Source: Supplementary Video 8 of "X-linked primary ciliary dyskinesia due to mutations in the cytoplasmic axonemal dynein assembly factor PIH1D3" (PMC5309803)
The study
The authors look for gene changes in people with primary ciliary dyskinesia, and use zebrafish carrying a transgenic insertion (hi1392Tg) in the single fish pih1d3 gene to test what the gene does in ciliated organs.

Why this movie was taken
It is one of a set of high-speed recordings of cilia in hi1392Tg mutants and control siblings, in the pronephros and the olfactory placode. This one is the olfactory placode of a hi1392Tg mutant embryo; the control sibling is in a separate movie. The embryo is anaesthetised with Tricaine and imaged live by DIC (transmitted light, no fluorescent marker) with a 40x water immersion objective and a high-speed camera. Single panel, 100 frames. The printed clock runs from 0 to 0.2894 s, about 2.9 ms per frame (the methods give 1,000 fps for the kymograph videos, so the exact rate is unsure). Embryo age is not stated for this movie. Scale bar 10 µm.

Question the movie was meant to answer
Do the cilia of the olfactory placode move in this mutant, and if so, how and where?

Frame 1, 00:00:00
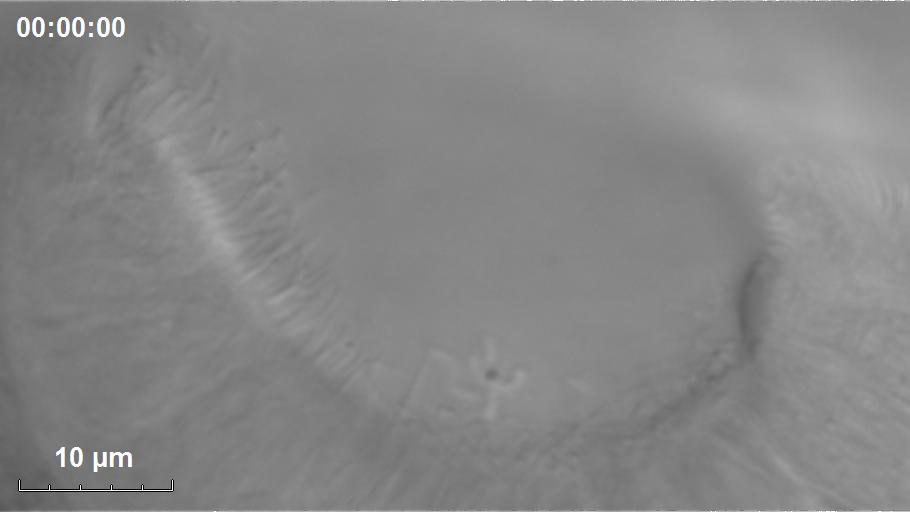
The olfactory placode of this embryo has formed a pit, a cup of epithelium around a fluid-filled lumen roughly 35–40 µm wide. In zebrafish, multiciliated cells concentrated around the rim of the pit beat to draw water and odorants past olfactory sensory neurons, whose own cilia and microvilli mainly detect odour. Beating requires dynein arms, the ATP-driven motors that slide the axoneme's microtubule doublets. PIH1D3 belongs to a family of HSP90 co-chaperone proteins linked to assembling these motors in the cytoplasm, so its loss could leave cilia that are built but poorly powered. The movie tests this in the hi1392Tg mutant; Tricaine silences nerve action potentials, so muscle receives no command [PMC4121177], but should leave dynein-driven beating intact.

The mutant's cells do build cilia: one wall carries a dense fringe of fine projections, about 5 µm long, standing side by side into the lumen. Near the pit floor, a small knob with radiating processes is probably a sensory neuron's dendritic knob with its cilia, though it could be a tuft or loose material. The opposite wall shows a shadowed edge with few resolvable cilia, perhaps because they lie out of focus. A single frame cannot separate still cilia from cilia caught mid-stroke, so motility remains open.

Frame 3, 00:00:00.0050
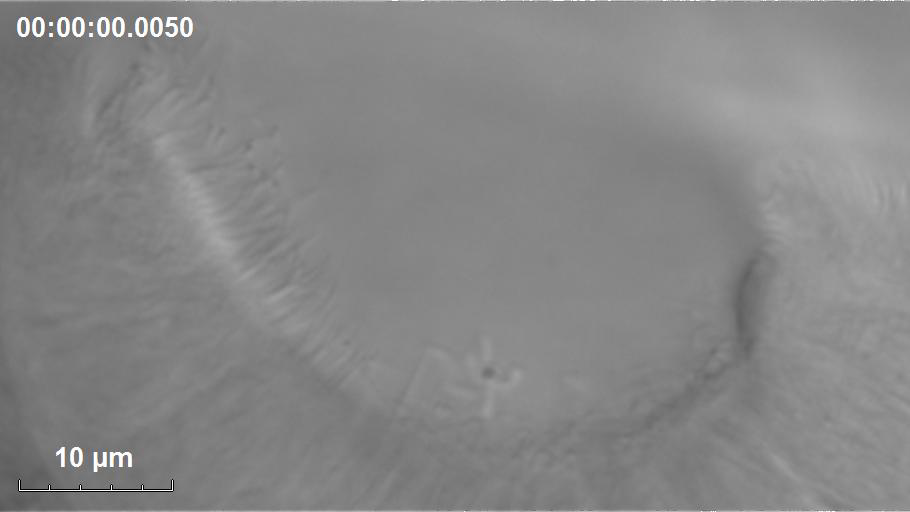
The ciliated wall shows no sign of a beat stroke in these first 5 ms: its cilia keep their spacing, tilt and curvature, and the dark points near their tips stay in the same arrangement. The pit walls, the fringe and the knob near the floor all shift together by about 0.2–0.3 µm, so the embryo or stage probably moved slightly and carried the cilia along. Dynein-driven bending would instead swing the tips relative to their anchored bases.

The interval is too short to call these cilia immotile. Zebrafish nasal cilia in other work beat at roughly 20–30 Hz, so 5 ms covers only about a tenth of a cycle. A power stroke would probably displace a 5 µm cilium's tip visibly in that time, but a pause or slow recovery stroke might not. Along the floor and opposite wall, faint wisps in the lumen change slightly. They could be poorly focused cilia moving, but the change is too weak to count as beating.

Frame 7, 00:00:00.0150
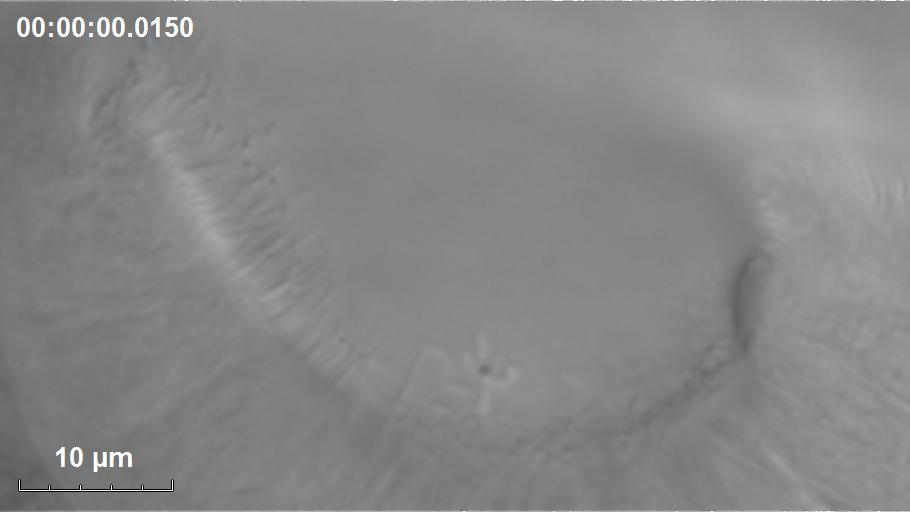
The mutant's ciliated wall still shows no beat stroke. Its cilia keep the same tilt, spacing and curvature through this 10 ms, and the dark points near their tips hold their arrangement. The fringe, the knob with its processes and the opposite wall all drift together by roughly 0.2–0.3 µm, so the tissue or stage is carrying the cilia passively. Dynein-driven bending would move tips relative to their bases, and neighbouring cilia would usually differ in phase.

About 15 ms have now passed, roughly a third of a cycle at the 20–30 Hz reported for zebrafish nasal cilia. With so many cilia in view, some should have been caught mid-stroke if they were beating normally, so this favours missing or severely weakened motor activity, though a slow beat remains possible. The faint wisps by the floor and opposite wall show no repeatable sweep, which weakens the earlier suggestion that they might be moving cilia.

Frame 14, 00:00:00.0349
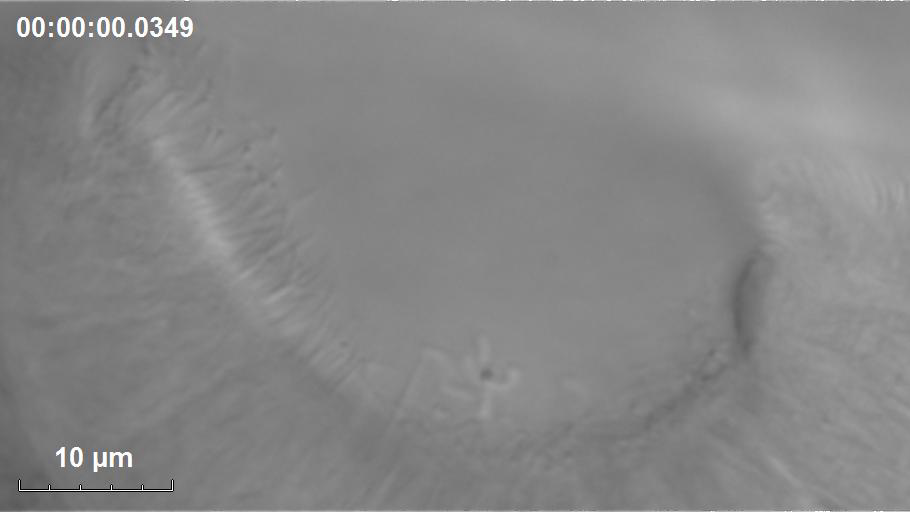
The mutant's cilia still show no beat. These 20 ms span about half a cycle at 20–30 Hz, so a normally beating cilium would be near the opposite phase of its stroke, yet the fringe keeps its tilt and the dark points near its tips keep their arrangement. One or two faint tips partway along the fringe look slightly different, but without a sweep, so a small focus change is the likelier cause. The knob near the floor has moved by about 0.3 µm with its processes unchanged, matching the shift of the surrounding tissue.

Along the floor and opposite wall, the fine projections and wisps persist in place, further weakening the idea that they are beating. With about 35 ms recorded, roughly 0.7–1 normal cycle, slow recovery strokes no longer explain the stillness well. Cilia built without working dynein arms would look like this, but DIC cannot show the arms, and a slow or intermittent beat remains possible.

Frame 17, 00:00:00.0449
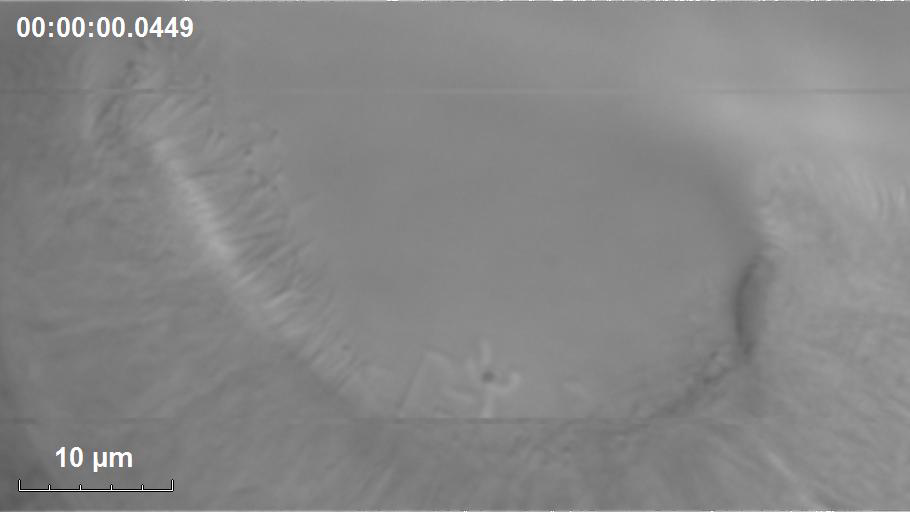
The mutant's cilia remain still through another 10 ms. Along the ciliated wall they keep their tilt and spacing, and the dark points near their tips keep the same pattern. The knob near the floor shifts by only about 0.2 µm along with its processes and the surrounding tissue, as expected if the cilia are carried passively.

By the printed clock, 45 ms have passed, about 0.9–1.35 cycles at 20–30 Hz. A beating cilium could look unchanged after one full cycle, but the earlier comparisons sampled other phases and found no stroke either. This strengthens the case that little or no dynein-driven bending is occurring, probably because motor assembly is impaired, although a slow or intermittent beat is still possible.

The clearest change, along the pit floor, comes from horizontal image seams that cut across the knob's lower process, so it is not ciliary movement. The wisps near the opposite wall still show no sweep.

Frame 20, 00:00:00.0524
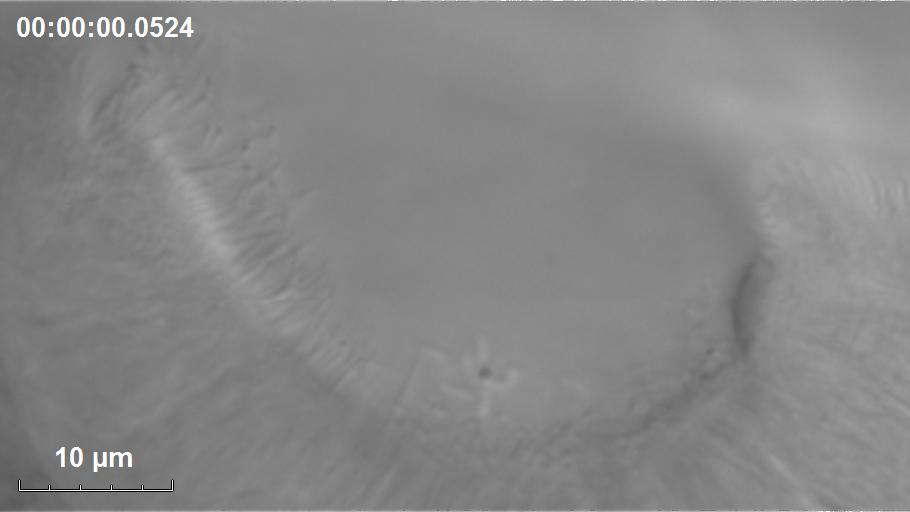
The mutant's cilia still do not beat, although this interval holds less independent evidence than its 7.5 ms suggests. By its end, most of the picture, including the rim and lower fringe, the knob and the floor, is an exact repeat of an image recorded at 30 ms, so their unchanged appearance says nothing new. The middle of the ciliated wall is newly recorded throughout: its cilia keep their tilt and spacing while moving only about 0.1 µm, and no tip swings away from its base.

About 52 ms have now passed by the clock, 1.0–1.6 cycles at 20–30 Hz. The earlier 2.5 ms steps and the continuously recorded middle of the fringe are too closely spaced for cilia returning to the same phase to explain the match. Normal-rate beating is therefore very unlikely in the cilia that can be resolved, which fits axonemes that assemble but lack enough working dynein. DIC cannot show the motors, and a rare twitch remains possible.

The knob's backward shift of 0.2–0.3 µm comes with the repeated image and is not tissue movement. It therefore gives no new evidence on whether the knob is anchored.

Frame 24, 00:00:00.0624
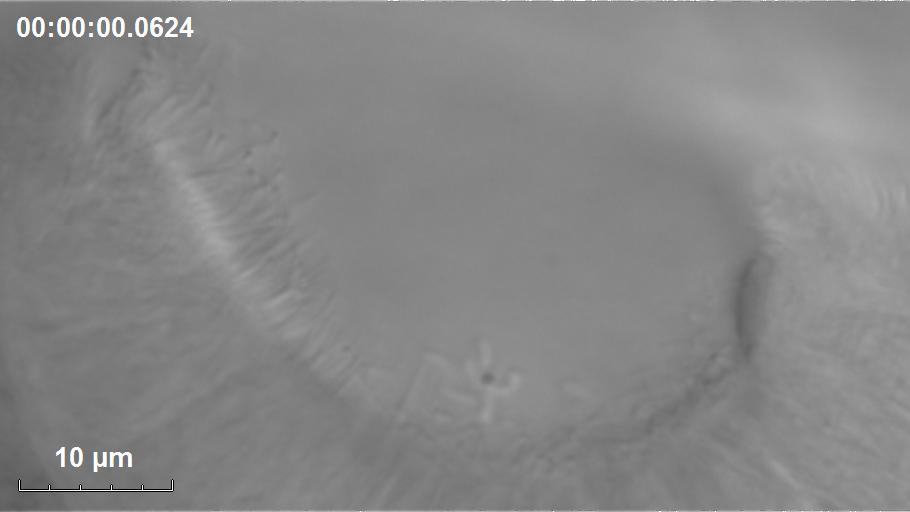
The mutant's cilia remain still while the tissue beneath them moves. For most of these 10 ms, the rim and lower fringe, the knob and much of the opposite wall are exact repeats of images recorded at 30–37 ms. They then jump forward in one step, so their shift of about 0.35 µm toward the floor is mostly an effect of recording. The middle of the ciliated wall, recorded continuously, shows the real motion: about 0.2 µm, steadily and away from the floor. Its tips move exactly with their bases, so the cilia ride with their cells instead of bending. A heartbeat could push the head this way, as Tricaine at normal doses has little effect on the embryonic heart's contraction [PMC4121177], but stage vibration would look similar.

About 62 ms, or 1.2–1.9 cycles at 20–30 Hz, have now passed without a resolvable stroke, which still fits failed or severely reduced dynein-driven sliding. The opposite wall's dark edge appears to move and broaden because it spans parts of the picture from different moments. Faint striations beyond that wall show no clear sweep.

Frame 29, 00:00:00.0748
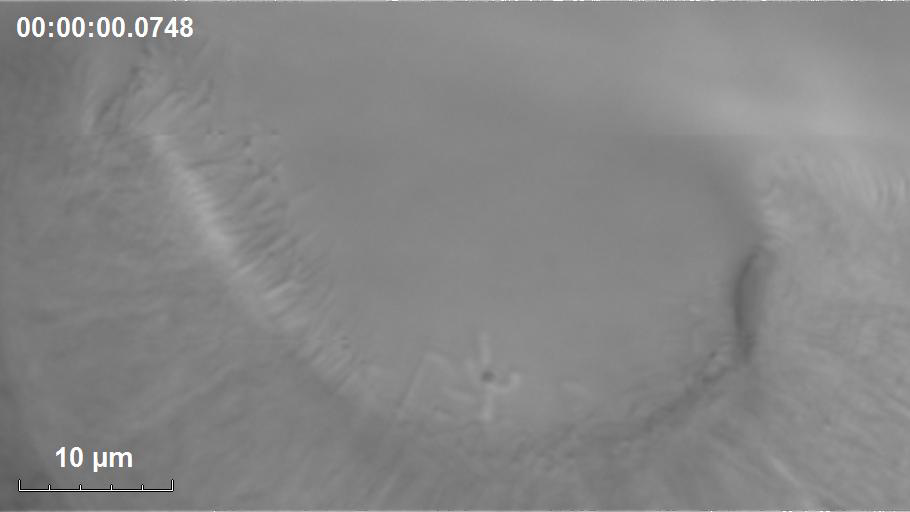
The mutant's cilia stay motionless for another 12 ms. Along the ciliated wall they hold their tilt and spacing at each 2.5 ms step, including the longer, better-separated cilia near the rim, where a bend would be easiest to see. About 75 ms, or 1.5–2.2 cycles at 20–30 Hz, have now passed without a stroke. Sustained beating at the normal rate is therefore effectively excluded for the resolvable cilia, consistent with axonemes that lack effective dynein drive.

The only real displacement is again passive: the continuously recorded middle of the ciliated wall glides about 0.3 µm away from the floor, tips and bases together. The rest of the tissue looks nearly steady until the last step, when most of the fringe jumps about 0.5 µm while the knob and floor move only about 0.1 µm. That mismatch falls on horizontal image seams, so the final image joins different moments and the jump is neither a stroke nor a local contraction. The apparent break among the upper ciliary tips lies on one such seam and is not a bend. This weakens sudden shifts as evidence for a heartbeat.

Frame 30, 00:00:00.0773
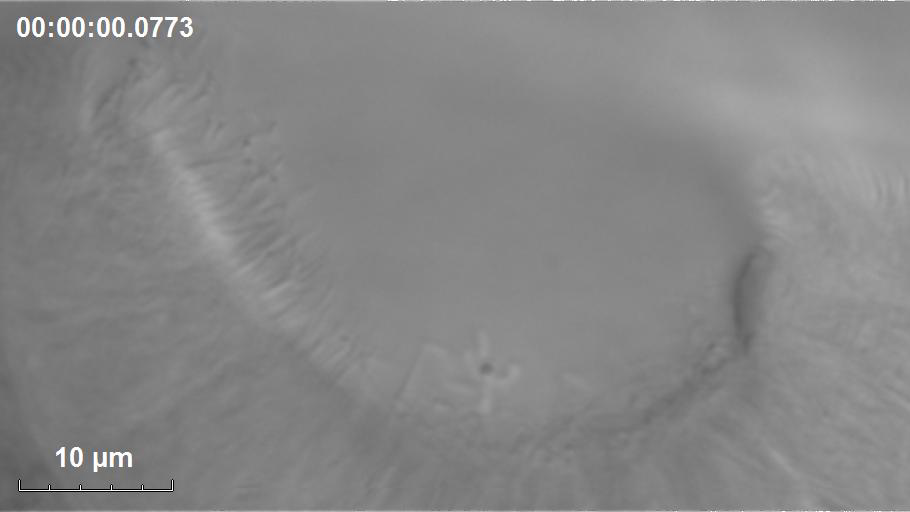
The mutant's cilia still do not beat. The fringe on the ciliated wall keeps its tilt, spacing and tip pattern, and its upper tips look continuous now that the image seam across them has gone, which supports the earlier reading that their break was not a bend.

The largest change is in the lower pit. The knob, the wisp beside it, the floor and the lower end of the opposite wall all shift together toward the lumen by about 0.5 µm, while the upper opposite wall and most of the fringe barely move. The knob's processes keep their arrangement, so nothing is bending at its base. Real tissue could deform locally, but such an abrupt offset within 2.5 ms more likely means the previous image joined slightly different moments. It is therefore weak evidence for a heartbeat. Without a stroke, these cilia are probably not driving flow, although flow itself cannot be seen here.

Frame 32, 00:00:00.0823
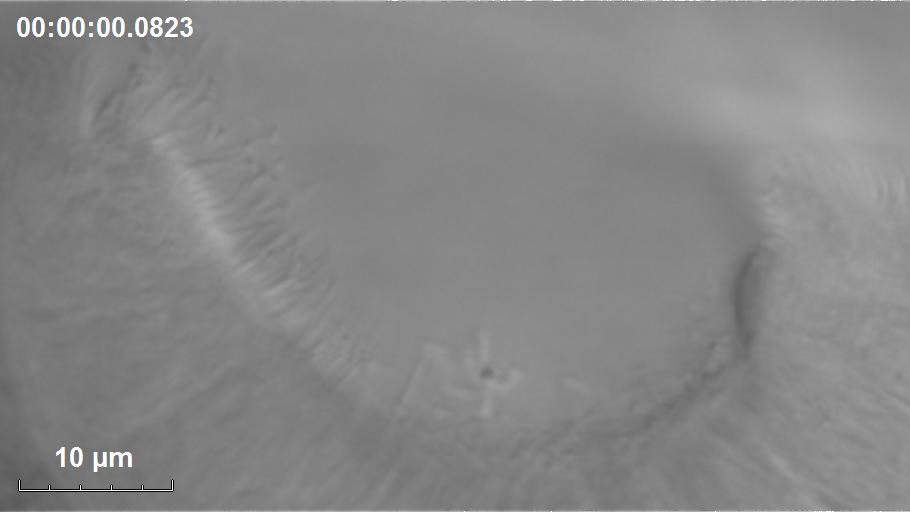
The mutant's cilia make no stroke in these 5 ms. The fringe keeps its tilt, spacing and tip pattern, bringing the record to about 82 ms, or 1.6–2.5 cycles at 20–30 Hz. This adds little beyond confirming the earlier conclusion: the cells have built their cilia, but the resolvable ones show no sign of effective dynein-driven bending.

The knob near the floor holds its position at first, then moves about 0.3 µm away from the lumen with the adjacent wisp and floor, partly undoing the previous jump. Its processes keep their arrangement, so nothing is actively bending. The shift follows a horizontal image seam across the floor, and most of the ciliated fringe barely moves. This abrupt reversal supports a recording offset, perhaps on top of slight tissue or stage movement, over a local contraction or heartbeat. The slightly altered dark edge of the opposite wall shows no ciliary sweep either.

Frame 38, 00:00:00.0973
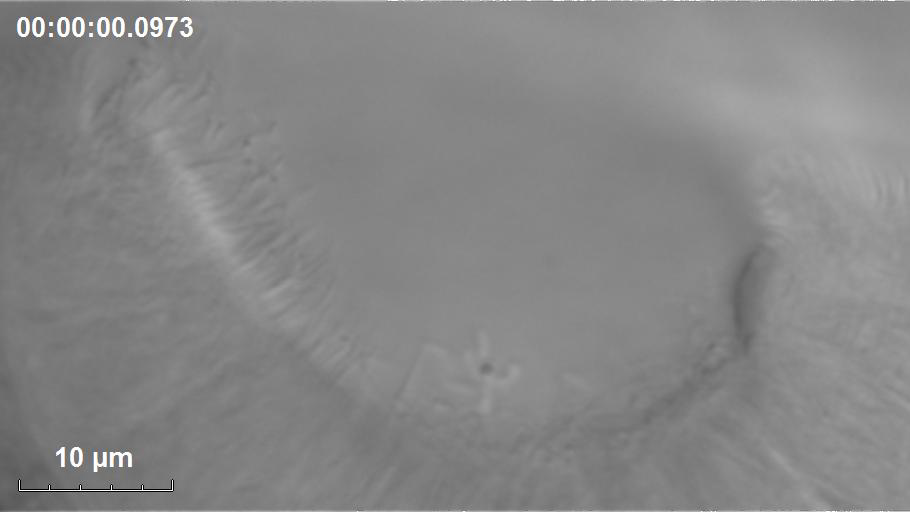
The mutant's cilia make no stroke over these 15 ms, about a third to nearly half of a cycle at 20–30 Hz. The fringe keeps its tilt and spacing at each 2.5 ms step. Even the well-separated cilia near the rim hold their curvature, and the dark points near the tips keep their arrangement. The last image, however, largely repeats the one at 77 ms, except along the middle of the fringe, so it adds little independent evidence. With about 97 ms recorded, or 1.9–2.9 cycles, the case for little or no effective dynein-driven bending grows steadier, although a rare twitch cannot be ruled out.

The knob near the floor moves about 0.3 µm toward the pit opening with its processes unchanged, building over several steps as a real, slow movement of tissue or stage would. Much of the fringe first jumps back by about 0.3 µm in one step and then rises again with the knob; that first jump is another image splice. The continuously recorded middle of the fringe shifts by only about 0.1 µm, and the opposite wall shows no ciliary sweep.

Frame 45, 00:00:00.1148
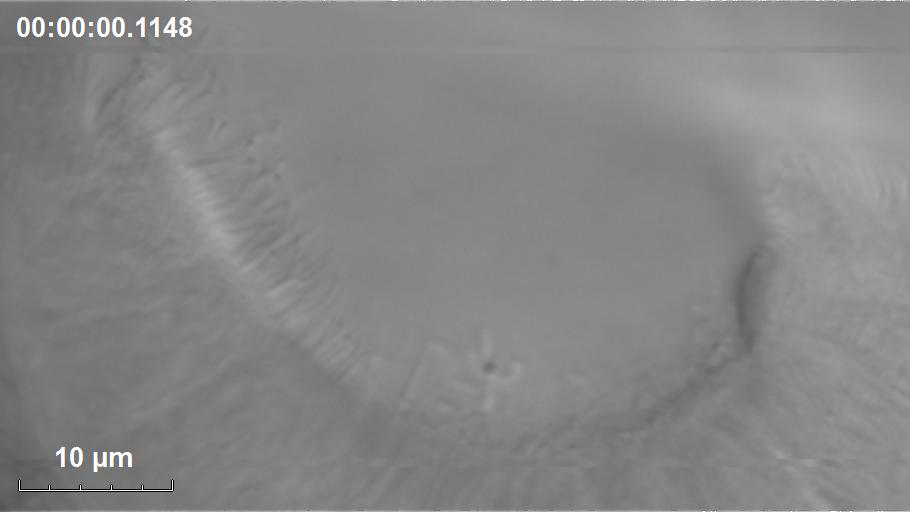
The mutant's cilia make no stroke in this 17 ms, a third to a half of a cycle at 20–30 Hz. Along the ciliated wall, the fringe keeps its tilt and curvature from step to step, and the dark points near the tips keep their arrangement, including beside the better-separated cilia at the rim. About 115 ms, or 2.3–3.4 normal cycles, have now passed without visible bending. Several missed cycles point to a persistent lack of effective dynein drive more than to a brief pause, although this movie alone cannot tell which motors are missing.

The fringe, the knob near the floor and the opposite wall move together by about 0.2 µm, barely at first and mostly in the last few milliseconds. Tips and bases travel together, so the epithelium is again carrying its cilia passively. Cilia toward the floor look slightly crisper, probably from a small focus change, since none sweeps.

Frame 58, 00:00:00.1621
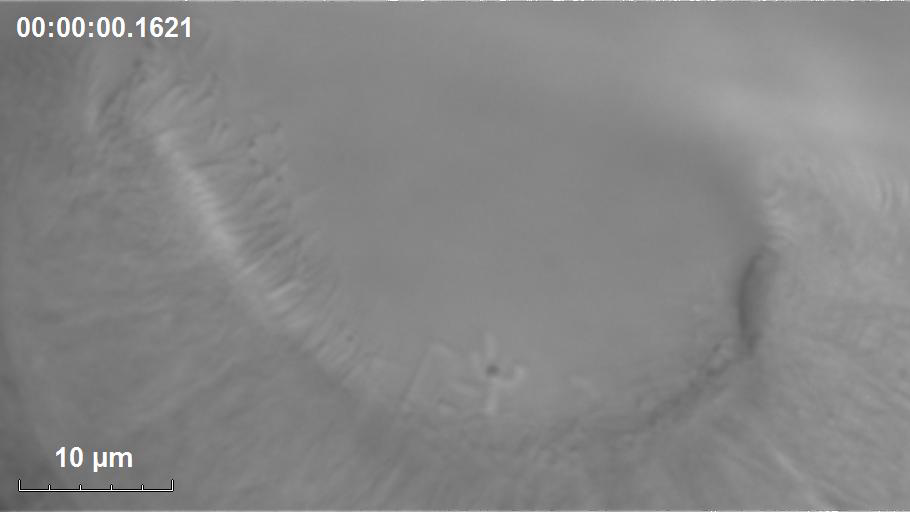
The mutant's cilia go through another 47 ms, about 0.9–1.4 cycles at 20–30 Hz, without a stroke. The fringe on the ciliated wall keeps its tilt and spacing at intermediate times 5–15 ms apart, so a full cycle returning to the same phase cannot explain the match. The total is now about 162 ms, or 3.2–4.9 normal cycles. A brief pause shared by this many cilia is increasingly unlikely, and a lasting failure of dynein-driven sliding fits better; a very slow beat or rare twitch remains possible.

Cilia toward the floor and the straight, thin projections beside the knob look crisper, probably through a small focus change. The projections stay straight as they sharpen, as unpowered axonemes would, though sensory cilia could look the same. The knob and nearby tips shift about 0.3 µm together, again passively. The opposite wall and the wisps at its base hold their shape, giving no evidence of beating there.

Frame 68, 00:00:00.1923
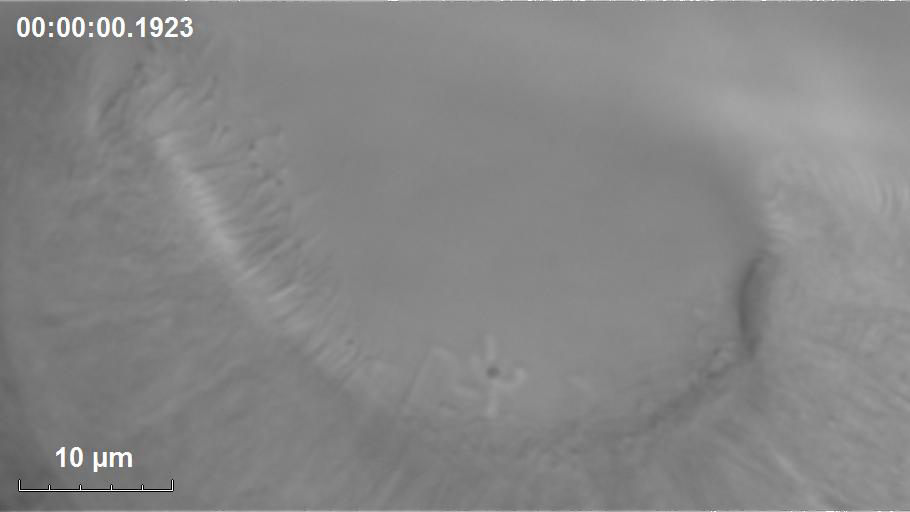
The mutant's cilia make no stroke over these 30 ms, about 0.6–0.9 of a cycle at 20–30 Hz. On the ciliated wall they keep their tilt, order and curvature at intermediate times 2.5–8 ms apart, and the dark points near the tips keep their arrangement. The total is now about 192 ms, or 3.8–5.8 normal cycles, so even a beat slowed several-fold, to about 5 Hz, should have taken most of a cycle and bent the cilia visibly. Strongly slowed beating is therefore less likely than before, leaving near-complete loss of effective dynein-driven bending or only rare twitches.

A few bright cilia partway down the wall lose contrast by the end while their direction stays the same, so a slight focus change is more likely than bending. The knob near the floor shifts about 0.2 µm with its processes unchanged, again passively, and the opposite wall shows no sweep.

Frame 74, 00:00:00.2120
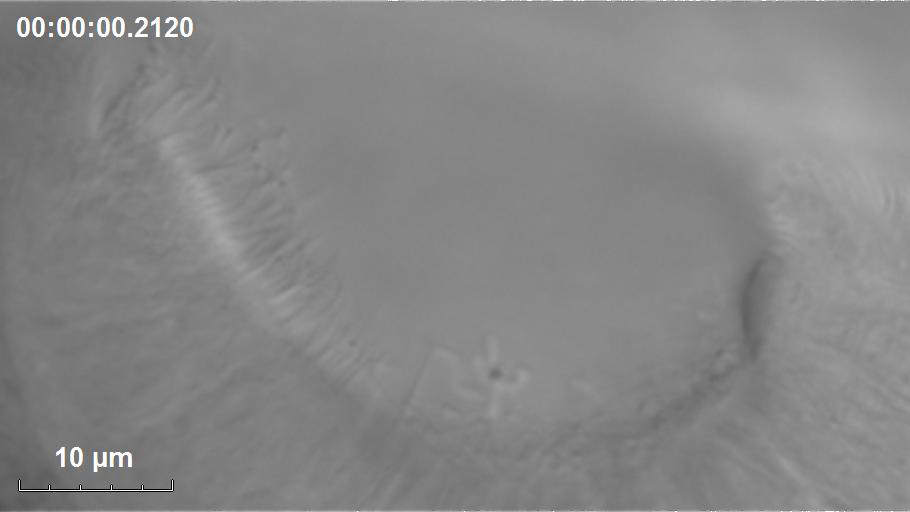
The mutant's cilia still make no stroke over these 20 ms, about 0.4–0.6 of a cycle at 20–30 Hz. The fringe keeps its tilt and order at steps of 2.5–5 ms, and the longer cilia near the rim hold their curvature. The record now reaches 212 ms, or 4.2–6.4 normal cycles, and covers just over one full cycle even at 5 Hz. A strongly slowed but regular beat is therefore harder to sustain as an explanation, and near-complete failure of dynein-driven sliding fits best; an isolated twitch outside the sampled moments remains possible.

The ciliary tips, the knob near the floor and the opposite wall shift together by about 0.2 µm, so the epithelium is again carrying its cilia passively. The bright apical band at the cilia's bases and the cells behind it change slightly in contrast without any bending, probably from a small focus change. The faint striations beyond the opposite wall also look a little different, but are too poorly resolved to judge for beating.

